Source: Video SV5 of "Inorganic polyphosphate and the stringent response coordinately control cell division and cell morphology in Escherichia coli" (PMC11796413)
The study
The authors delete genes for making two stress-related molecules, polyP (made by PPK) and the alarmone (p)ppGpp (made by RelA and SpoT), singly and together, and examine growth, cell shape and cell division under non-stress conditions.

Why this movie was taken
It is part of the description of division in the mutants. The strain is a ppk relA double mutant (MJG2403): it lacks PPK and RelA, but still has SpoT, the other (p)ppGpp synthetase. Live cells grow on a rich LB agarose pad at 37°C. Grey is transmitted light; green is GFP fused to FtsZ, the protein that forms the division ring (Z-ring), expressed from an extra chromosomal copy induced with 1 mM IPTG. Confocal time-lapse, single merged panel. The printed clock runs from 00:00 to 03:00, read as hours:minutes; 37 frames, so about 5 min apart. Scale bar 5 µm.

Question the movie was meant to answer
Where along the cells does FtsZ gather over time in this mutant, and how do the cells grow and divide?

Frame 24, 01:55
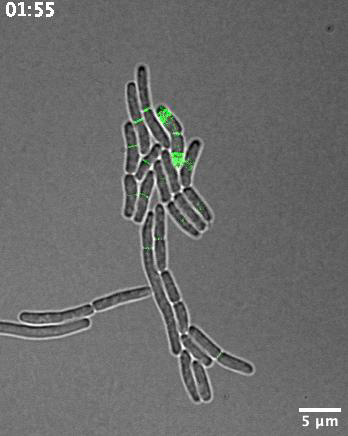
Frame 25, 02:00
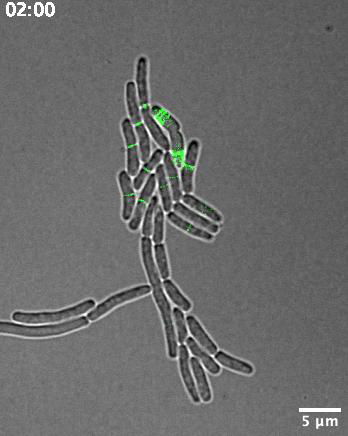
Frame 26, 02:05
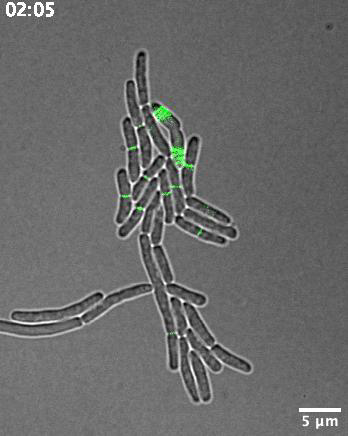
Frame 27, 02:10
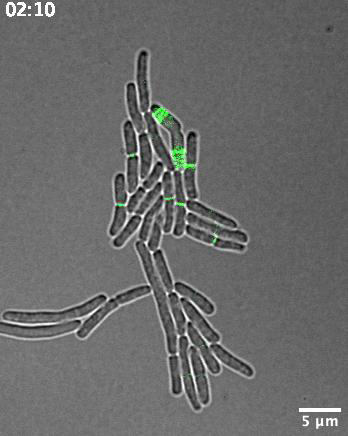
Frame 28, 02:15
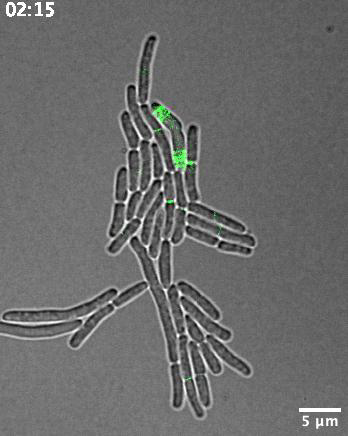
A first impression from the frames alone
A midcell Z-ring thins and disappears without division, leaving a notch while FtsZ holds two zones toward the ends. Seen: the cell has a strong midcell band from about 01:25. The band thins as FtsZ builds up toward both ends and is gone at 02:00. The body stays continuous past a one-sided notch. Other bright rings in this lineage usually end in division. Known: Z-rings exchange subunits, and nucleoid occlusion and Min restrict where they form. Inference: the end zones may have outcompeted the midcell ring. Alternatively, unsegregated DNA may have occupied the centre and excluded FtsZ to DNA-poor ends, which would explain two blocks flanking a dim middle. The DNA idea is not in the notes and is untested, because no DNA marker is present.

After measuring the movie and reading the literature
One cell abandons a started division
In one mutant bacterium the ring that normally cuts the cell in two formed at the middle and a shallow pinch appeared, but the ring protein then piled up near both ends, the middle ring vanished and the cell stayed undivided, while the seven other cells of its generation divided.

What cannot be tested comes first. There is no DNA or membrane marker, no raw channel data and no FtsZ titration, so the cause is inferred and the event is one cell.

The event itself is real. At frame 18 the upper group has eight cells. All eight form midcell rings; seven divide by about frame 27 and one, the brightest, does not. Its midcell ring, visible for 30-35 min, fades slowly from frame 19 and collapses between frames 23 and 25 (peak 114, 48, 5), with no return to frame 31. The cell is still undivided at frame 37. At frame 25 a notch about 0.3 µm deep is seen, with a faint dent opposite. It seems to become shallower, but the measurement is noisy and the neck-width measure shows no clean trend.

FtsZ at both ends is ring-bright before the collapse. This is not just a fixed pool moving: displayed green rises about five-fold while length doubles. The sister, born from the same division, stays flat and divides by frames 23-24, although it was already somewhat dimmer per length at frame 18. Focus, bleaching and medium are shared by both. The paper's unmerged GFP panel shows ladders near the ends and diffuse signal between.

My best guess is that excess FtsZ, from an extra inducible copy, stalled the division and favoured end assemblies. Against it, FtsZ overexpression is described as giving midcell rings as well as polar ones, so the emptied centre is unexplained. Central DNA, Min failure and a closed but unseparated septum remain open.

The paper shows the endpoint of this very cell: Fig 5B, six rings, 'no Z-rings forming in the middle'. Figs 7, S5, S6 and S7 show other cells. The movie adds that this cell did hold a midcell ring first. I did not find that stated.

Nearest print: uropathogenic and ΔdamX E. coli, where rings disassemble without division, though rings that had begun constricting stayed. What is left as new is loss after a shallow pinch together with a cell-specific surge. It did not recur in five other movies, viewed mostly on sampled frames. So this is a new case of a known kind, in one cell. Graded induction of FtsZ-GFP in wild type, with DNA and membrane dyes, would show whether polyP and RelA matter.

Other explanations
1. Central DNA excluding FtsZ (nucleoid occlusion), about 15%. For: two end blocks flank a dim middle for an hour; Fig S9 legend describes a nucleoid spread along a filament (triple mutant). Against: a midcell ring sat there for 30-35 min. Untestable: no DNA marker.
2. Loss of Min control as main cause, about 12%. For: end assemblies; the authors liken ring positions to min mutants. Against: 7 of 8 cells place and use midcell rings; does not itself explain the surge. Excess FtsZ overriding Min would merge with the best explanation.
3. Normal late FtsZ departure with a closed but unseparated septum, about 15%. For: the ring fades when the sister divides; a line crosses the cell at frames 23-24; early FtsZ departure is known (Söderström title in the references of PMC9233674; original not opened). Against: no line from frame 25, no separation for 60 min, no new midcell rings in the halves. The frame 23-24 line is contaminated by green compression. Untestable without a membrane dye.
4. Focus, bleaching, display artefact, under 5%. Against: ends and neighbouring rings stay bright in the same frames, few saturated pixels, separate GFP panel agrees.

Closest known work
PMC9233674 (opened, passages), the nearest: in uropathogenic E. coli filaments and UTI89 ΔdamX elongated cells, FtsZ rings form and disassemble without division; in one filament one ring brightens while another disassembles. Same: ring loss without division, FtsZ gain elsewhere. Differs: strain and condition, no cell-wide surge reported in the passages; a ring that had started constricting remained until a late stage. Left as new: loss after a shallow pinch in one non-filamentous-length cell, with a surge and a dividing sister.

PMC5587298 (opened, passages): overproduced proto-ring or Zap proteins give faulty FtsZ-rings and block division. Differs: induced at population level, no single ring followed to loss.

PMC5603902 (opened, passages): Z-ring structure and constriction; nothing on abandonment in the passage returned.

PMC7078482 (abstract only): B. subtilis minD mutant keeps polar FtsZ rings; different origin.

PMC11796413 (source): endpoint of this cell.

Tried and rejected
Depletion of a fixed FtsZ pool: rejected as the whole story, since displayed total grows. Halo-to-halo neck width: scattered 11-14.5 px with no clean trend (11.0 at frame 23, 14.5 at frame 28, back to 12.5 at frames 30-31), so it neither proves relaxation nor excludes it. Notch fit failed at frames 18, 23, 24, 29 and gave deviations of 1.7-2.2 px at frames 20 and 22; the pinch relaxing is therefore only suggested. Frames 23-24 line as septum: not trusted because of green contamination. DNA version: untestable here.

